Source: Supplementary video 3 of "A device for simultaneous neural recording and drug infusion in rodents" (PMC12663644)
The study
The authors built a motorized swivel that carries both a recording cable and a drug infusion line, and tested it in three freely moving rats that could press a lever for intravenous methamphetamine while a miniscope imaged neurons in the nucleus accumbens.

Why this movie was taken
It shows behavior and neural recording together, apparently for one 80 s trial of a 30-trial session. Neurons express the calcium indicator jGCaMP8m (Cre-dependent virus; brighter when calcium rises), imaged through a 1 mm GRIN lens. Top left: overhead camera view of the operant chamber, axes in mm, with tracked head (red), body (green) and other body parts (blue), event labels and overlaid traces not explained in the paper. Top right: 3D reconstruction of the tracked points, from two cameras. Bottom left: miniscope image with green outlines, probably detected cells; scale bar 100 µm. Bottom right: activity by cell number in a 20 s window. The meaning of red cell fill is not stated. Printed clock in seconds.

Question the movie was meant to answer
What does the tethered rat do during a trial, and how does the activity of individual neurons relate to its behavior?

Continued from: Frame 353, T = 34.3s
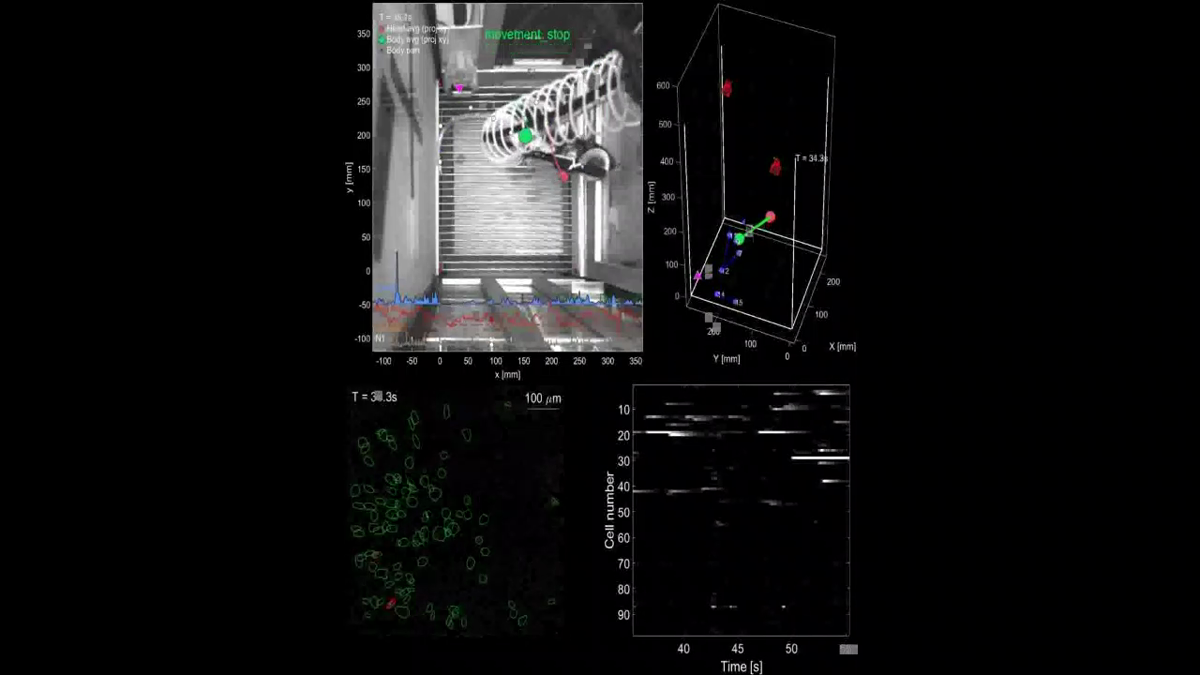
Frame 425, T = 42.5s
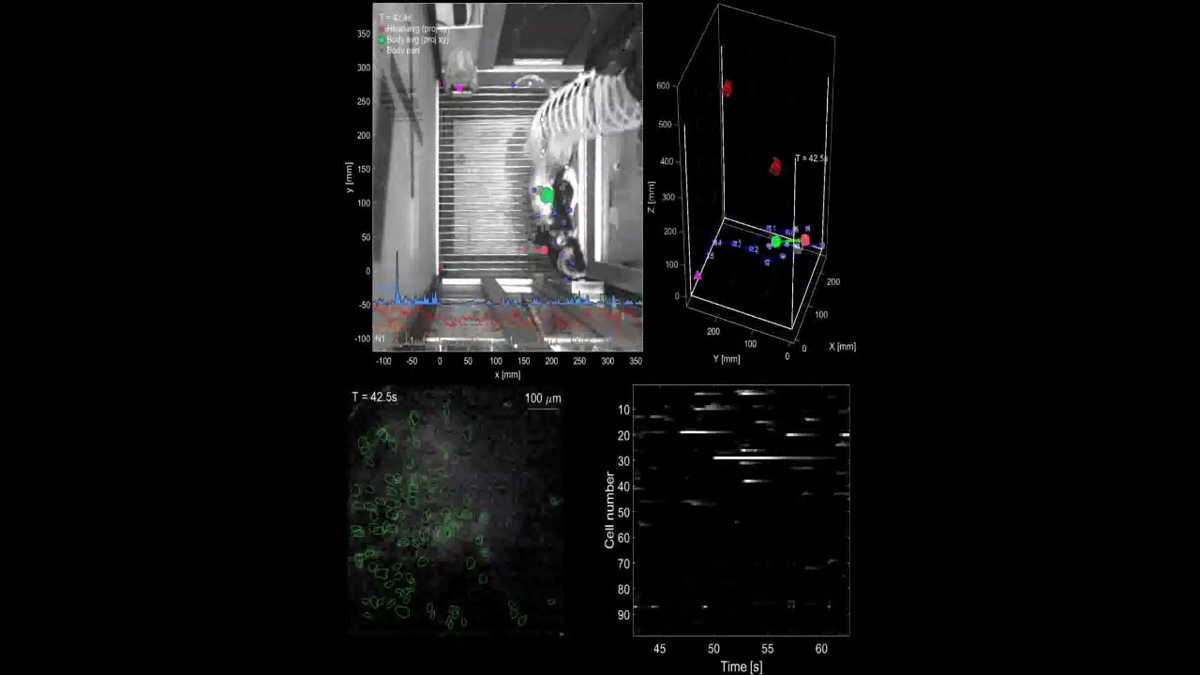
The rat stays at the probable drinking spout on the side wall, then runs to the far lever corner, while accumbens activity passes between a few cells and thins out. Its head stays about 80–95 mm up through 38.3 s, so it remains on all fours for the roughly 4 s between "sipper_approach" and "sipper_leave". By 38.9 s it is extended toward the end wall, tagged "FL_approach_press"; that label probably classes the visit by its outcome, since no press is tagged yet. It stops there until about 41.3 s, then swings its head toward the side wall.

A marginal cell, probably 19, stays filled at the spout, and its close neighbor, probably 20, fills from about 38.6 to 39.9 s, as the rat leaves. That handover could reflect a switch from staying at this wall to running, as cell 20 also became active around the runs near 2 and 13 s. A third cell is filled over the departure. At the lever, weaker bouts follow in rows near 13 and 14, and an edge cell lights near 41.7 s, so arrival evokes only scattered activity and no strong sustained response. The final diffuse brightening is not recruitment.

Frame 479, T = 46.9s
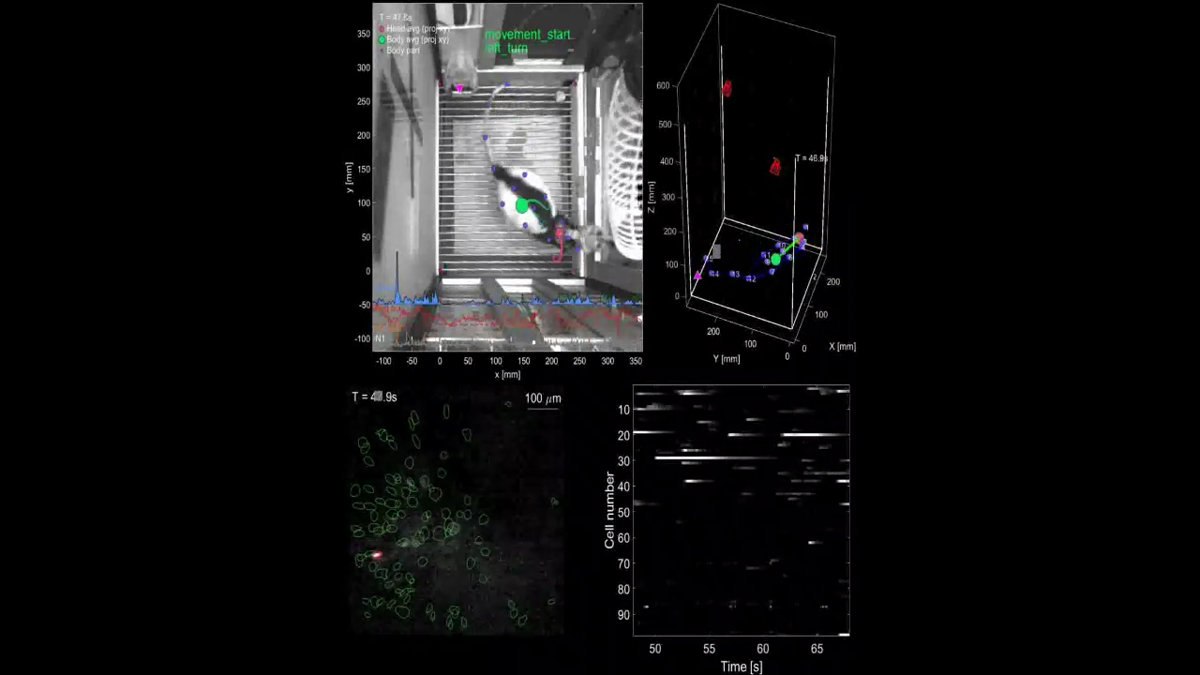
The rat completes a lever press that starts the pump, then lingers before turning back toward the side wall as one accumbens neuron starts a sustained bout. It stops at 43.3 s and lifts its head to about 130 mm at the lever near 44.3 s. At that moment the tags report a press on the "foodlever", a cue light coming on and "pump_on", and "lever_off" follows by about 44.9 s. "FL" is therefore the food lever, but its press here runs the pump and no pellet is tagged. An intravenous infusion is the likely outcome, although the fluid is not named.

Only one small spot at the field's edge fills near 44.3 s, and it flickers on and off throughout the movie. About one row is active on average around the press, so it recruits no broad population. A marginal cell fills by 46.9 s, before the left turn near 47.9 s, matching cell 19's onset, and stays filled as the turn begins. Its onset comes over 2 s after the press, so a direct response to press or cue is unlikely. Action preparation, the ongoing pump delivery or its recurring link to this side of the chamber remain possible.

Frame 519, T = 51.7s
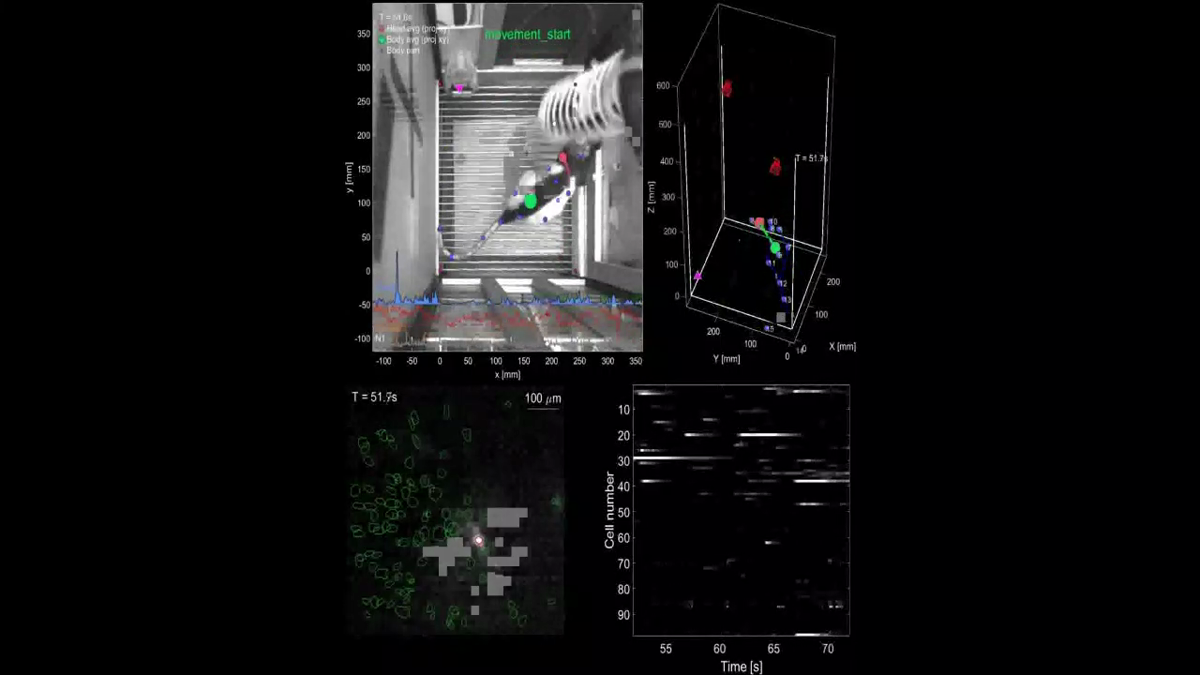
The rat leaves the lever for the probable drinking spout on the side wall as the pump stops, while accumbens activity passes from the marginal cell to the mid-field cell. "sipper_approach" and "FL_leave_press" appear near 48.1 s, with "cuelight_off" and "pump_off" by about 48.3 s. The pump has run for about 4 s, the infusion time used in another rat methamphetamine study (PMC11890418). That supports an infusion over food, although the syringe contents are not shown. The head stays at or below about 90 mm through 51.8 s, so the rat works at the wall on all fours and does not rear.

The marginal cell, probably 19, spans the turn and fades while the rat is at the spout. Two other cells light briefly on the way, the second of them probably cell 10. The mid-field cell lights near 50 s, matching cell 29's onset, about 6 s after the press. That cell's first bout began at the lever corner before any infusion, so neither one posture nor the drug explains both. Methamphetamine-evoked dopamine could modulate it, but one onset cannot separate a drug effect from sustained input.

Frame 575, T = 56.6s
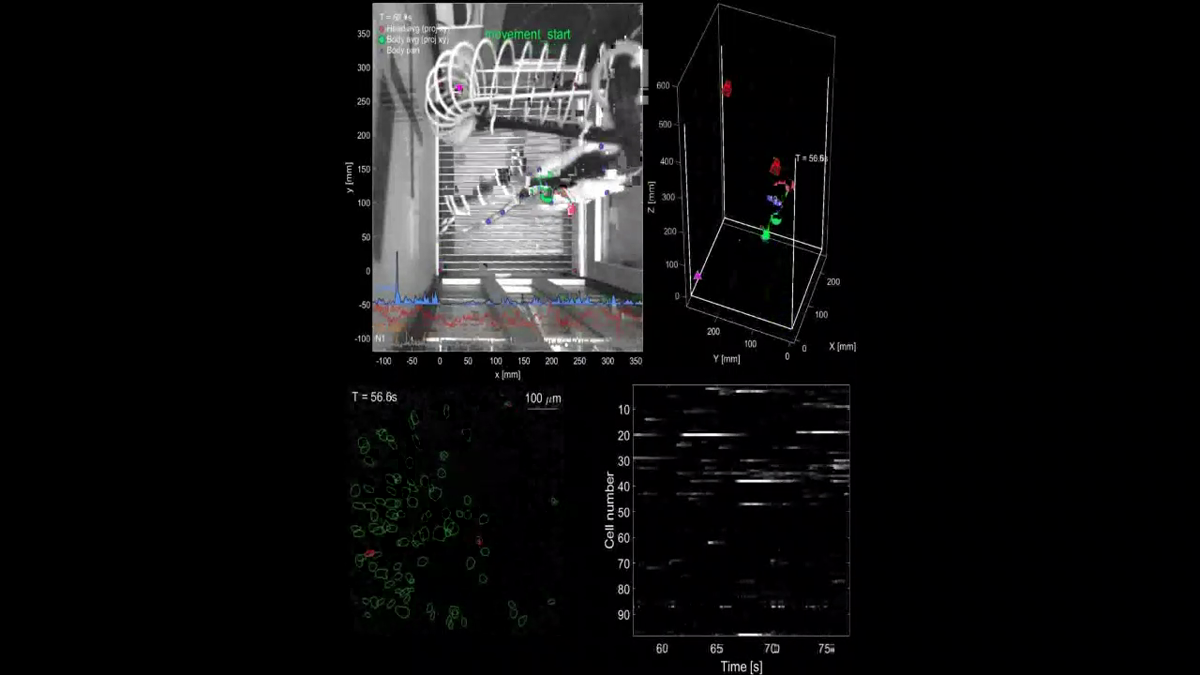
The rat briefly turns away from the probable drinking spout, then comes back and rears fully against the side wall, while the accumbens produces a brief multi-cell episode on the ground before activity thins out. Near 52.9 s the rat stops, tagged "sipper_leave", with its head low and turned from the wall. About six scattered cells are filled, the largest group yet, though still a small minority. Most fade by 54.8 s. "right_turn" and "sipper_approach" follow near 53.6 s, and the head climbs past 150 mm by 55.4 s, tagged "rearing", so the raised posture itself does not recruit the group.

The mid-field cell's neighbor is among them, matching cell 38's bout; firing here, away from the port, weakens my port link for it. The mid-field cell dims while the rear is held, as cell 29's row does, arguing against simple posture coding. A marginal cell fills from about 56.7 s, while the rat is still upright, matching cell 20's bout. This rear is far longer than the brief rise near 18 s and starts about 11 s after the pump came on. Methamphetamine can promote rearing in rodents, but one rear cannot show that here.

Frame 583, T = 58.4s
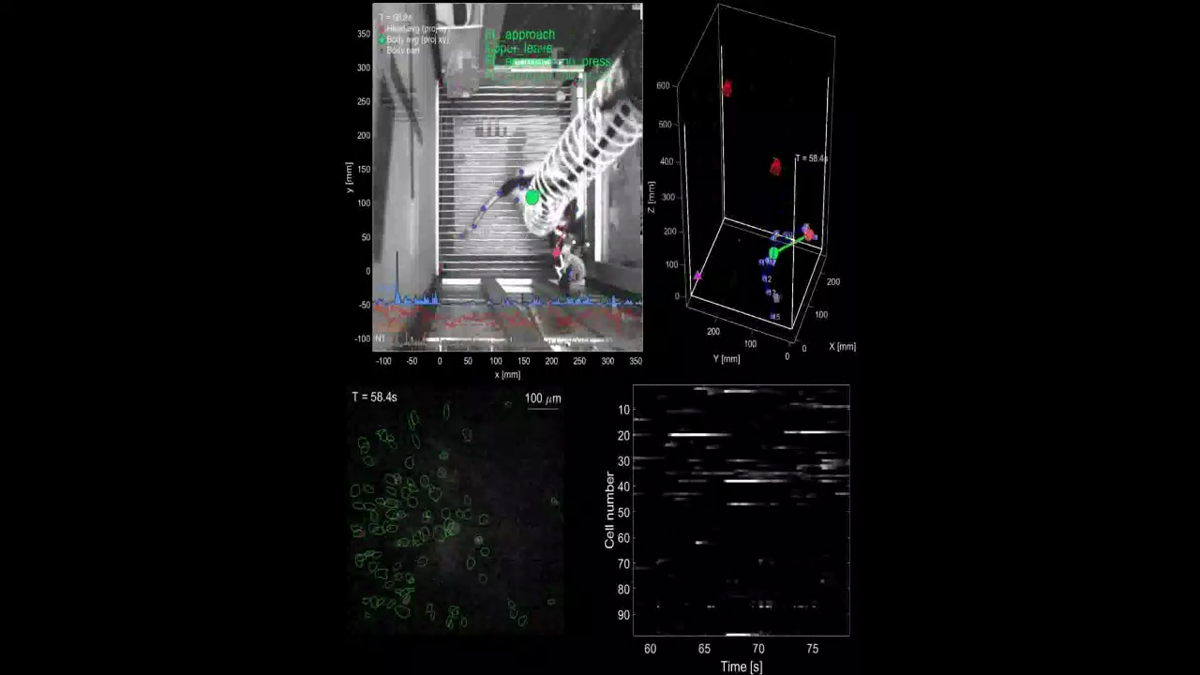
The rat ends its rear and lunges toward the far lever corner, while the imaged accumbens ensemble falls quiet. The head drops from about 110 mm to about 70 mm between 57.9 and 58.3 s as it sweeps along the side wall toward the end wall. The trunk and tail lag behind, so the head leads this approach. "FL_approach_no_press" and "sipper_leave" appear by 58.0 s, so this is another move to the food lever without a press; no new "lever_on" has been tagged since the lever went off, so it may be out of reach. Leaving this wall as "sipper_leave" appears fits a spout there.

The marginal cell, probably 20, is unfilled by 57.8 s, though its row fades only by about 59 s, so its bout starts before the lunge and spans it. That is the same relation it had to the runs near 2, 13 and 38.5 s, which suggests a link to moving off. No other cell is strongly filled during the drop, so this approach needs no broad burst in the detected cells, though weaker or unlabelled activity could contribute. The late diffuse brightening accompanies movement and is probably background, not recruitment.

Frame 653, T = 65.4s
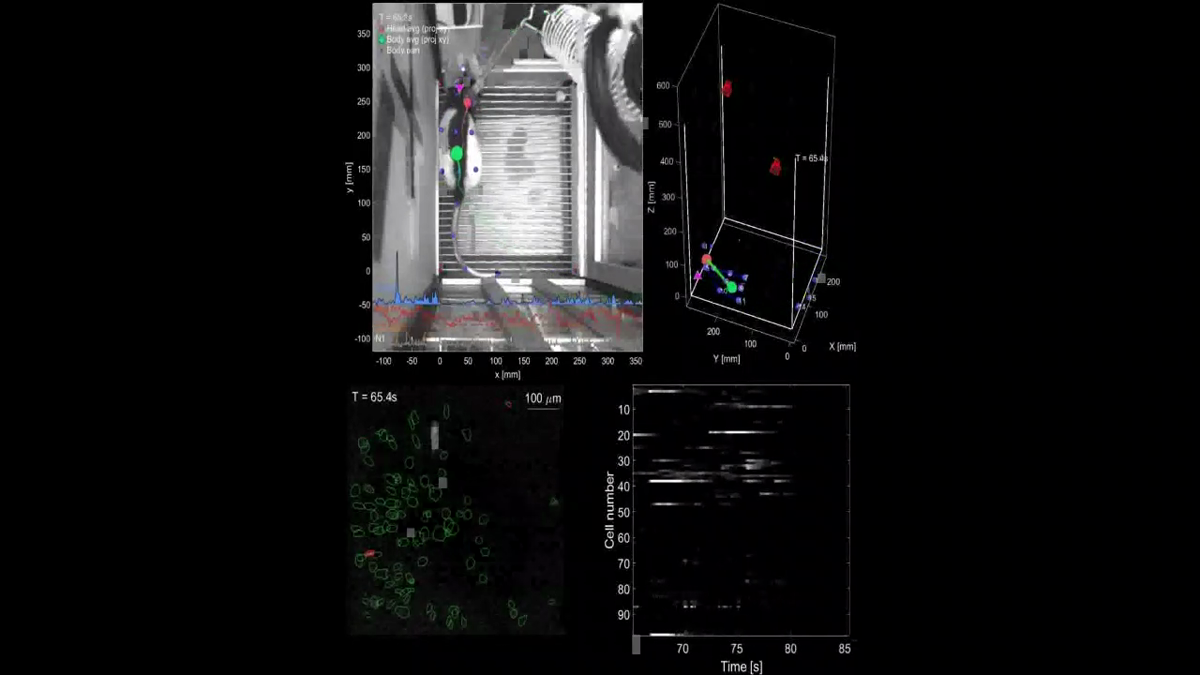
The rat interrupts its lever approach with another rear, then turns to the end wall and runs to the probable food port, while one accumbens neuron becomes active for the journey. The 3D track shows the head high above the body by 59.6 s, so the descent in my last note was brief and not a committed lever visit. A right turn carries the head along the end wall by about 61.8 s. "movement_start" follows near 63.0 s, then "FP_approach" and "no_pellet" at 64.2 s; the head reaches the port by 65.4 s.

No cell is clearly filled during the rear or early turn. A marginal cell is filled by 63.0 s and stays so through arrival, matching cell 20's bout from about 62 s. Cell 20 also became active before port-directed runs near 2 and 13 s, which suggests approach preparation or invigoration. Its bout near 38.5 s accompanied a run to the lever corner, so food-port specificity is unlikely. A second cell flashes near 64.2 s, possibly cell 62.

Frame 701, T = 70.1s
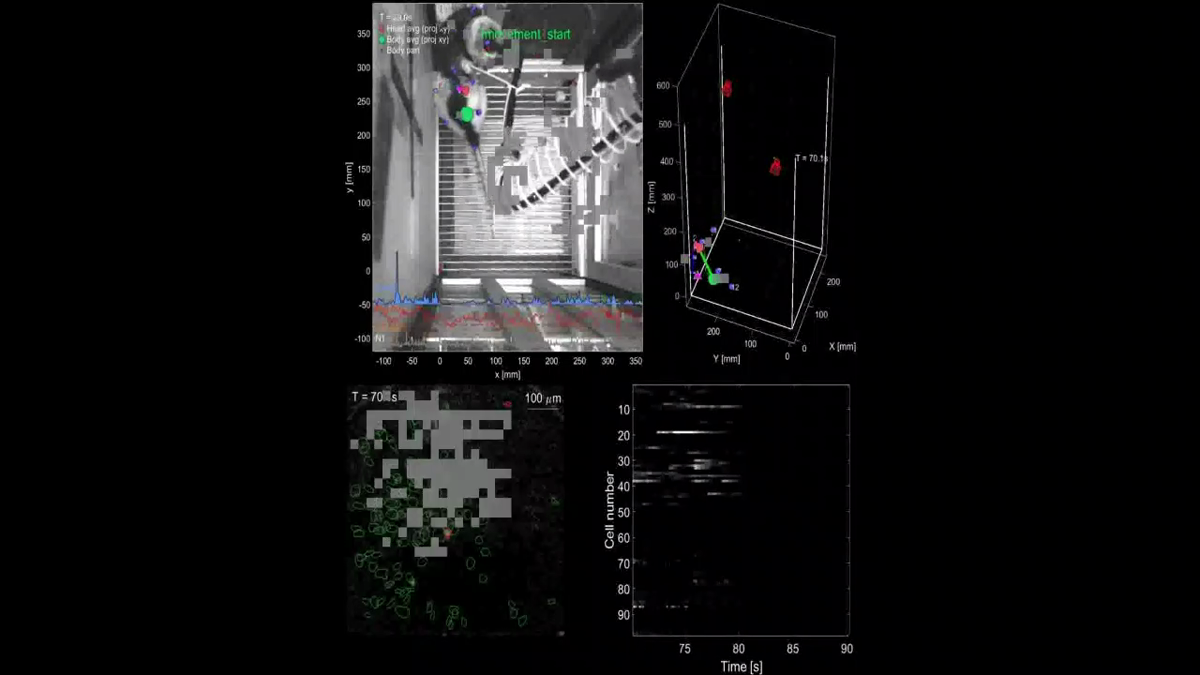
The rat stops at the probable food port, then rears against the wall above it, while the accumbens switches from one approach-related cell to a small group. It is tagged stopped at 66.2 s and moving again by 67.0 s. The 3D track shows the head rising by 67.8 s, tagged "rearing", with the trunk drawn up toward the wall through 69.4 s. The head is dropping by 70.1 s, so this is more investigation than eating.

The marginal cell, probably 20, stays filled at the stop but is unfilled by 67.0 s, fitting approach better than rearing. Several others then fill, matching near-simultaneous bouts in cells 3, 38, 47 and 98. The mid-field cell's neighbor, probably 38, outlasts most of them, partly reviving its port link. As near 53 s, grouped activity precedes a rear, perhaps from shared excitatory input preparing it, but the rear near 59.6 s lacked such a group. The diffuse brightening alone is not recruitment, and video corruption hides much of the final field.

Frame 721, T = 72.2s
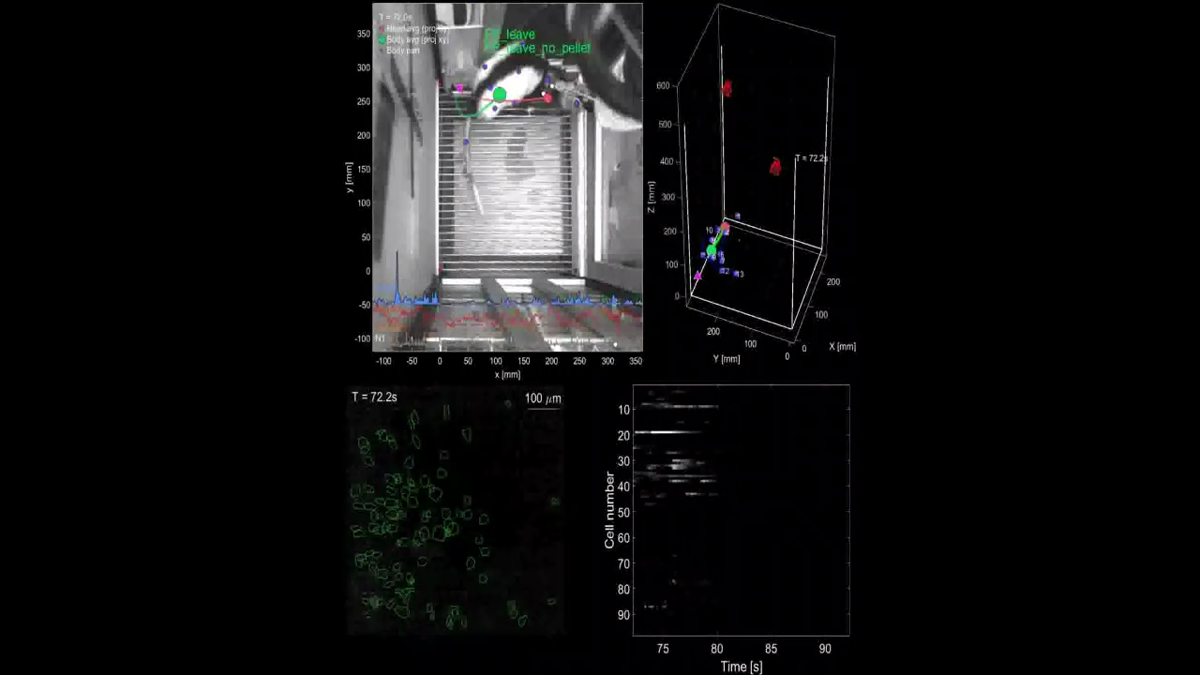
The rat makes a second rear of about the same height at the probable food port, then gives up and turns away, while the accumbens group active around the first rear dwindles to little more than one cell. The head only dipped, to about 110 mm at 70.2 s: it is back above 170 mm by 70.6 s, tagged "rearing", and stands directly above the body at 71.0 s as movement stops. It lowers by 71.6 s and sweeps along the end wall, with the trunk following by 72.2 s. "FP_leave_no_pellet" supports an unrewarded check.

The mid-field cell's neighbor, probably 38, is filled during the ascent and seems to be fading by 71.8 s, as cell 38's bout ends. Firing at the port and stopping at departure fits port or expectation coding, though rearing is confounded. This rear needed no large group, weakening my preparation idea. No cell is clearly filled at 72.2 s, but cell 19's bout begins about then. It follows this turn's onset, so it probably did not initiate it; movement feedback, upcoming action or arrival on that side of the chamber are possible.

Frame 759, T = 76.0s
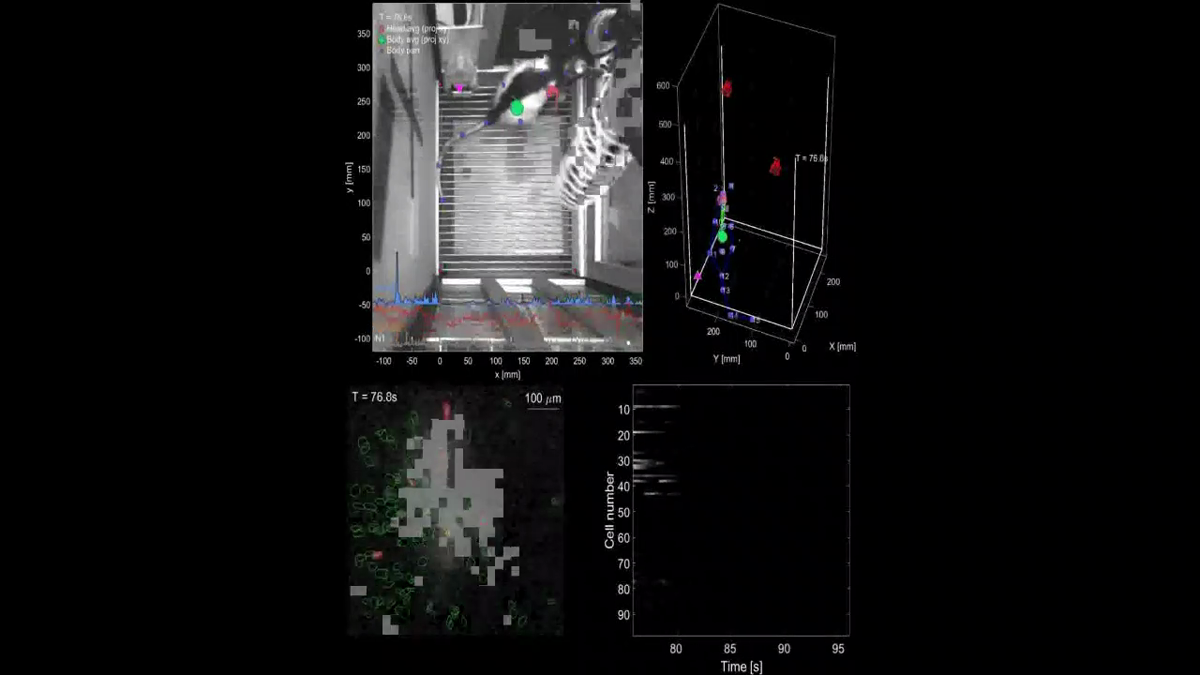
The rat reaches the end-wall corner opposite the port, pauses, then rears just after the houselight goes off, while one accumbens neuron stays active throughout and a few join as it rises. Its head arrives by 72.8 s, the trunk settles behind it, and start and stop tags near 73.4 s mark only small adjustments. "houselight_off" and "movement_start" appear together near 75.2 s, probably ending the trial after about 70 s, and the 3D track has the head rising off the floor by 76.0 s. The light change could have prompted the rear, but one coincidence cannot show it. No lever press is evident.

A marginal cell fills by about 72.4 s and remains so through stillness and ascent, matching cell 19's bout. Its earlier bouts also began with the rat at or heading toward this side of the chamber, whether turning, standing or at the spout. That favors place or lasting drive over coding of turning or rearing. Another edge cell is filled at 76.0 s, as several rows near 30–33 become active, suggesting a small group at rear onset. Video corruption hides much of the field, so its true extent is uncertain.

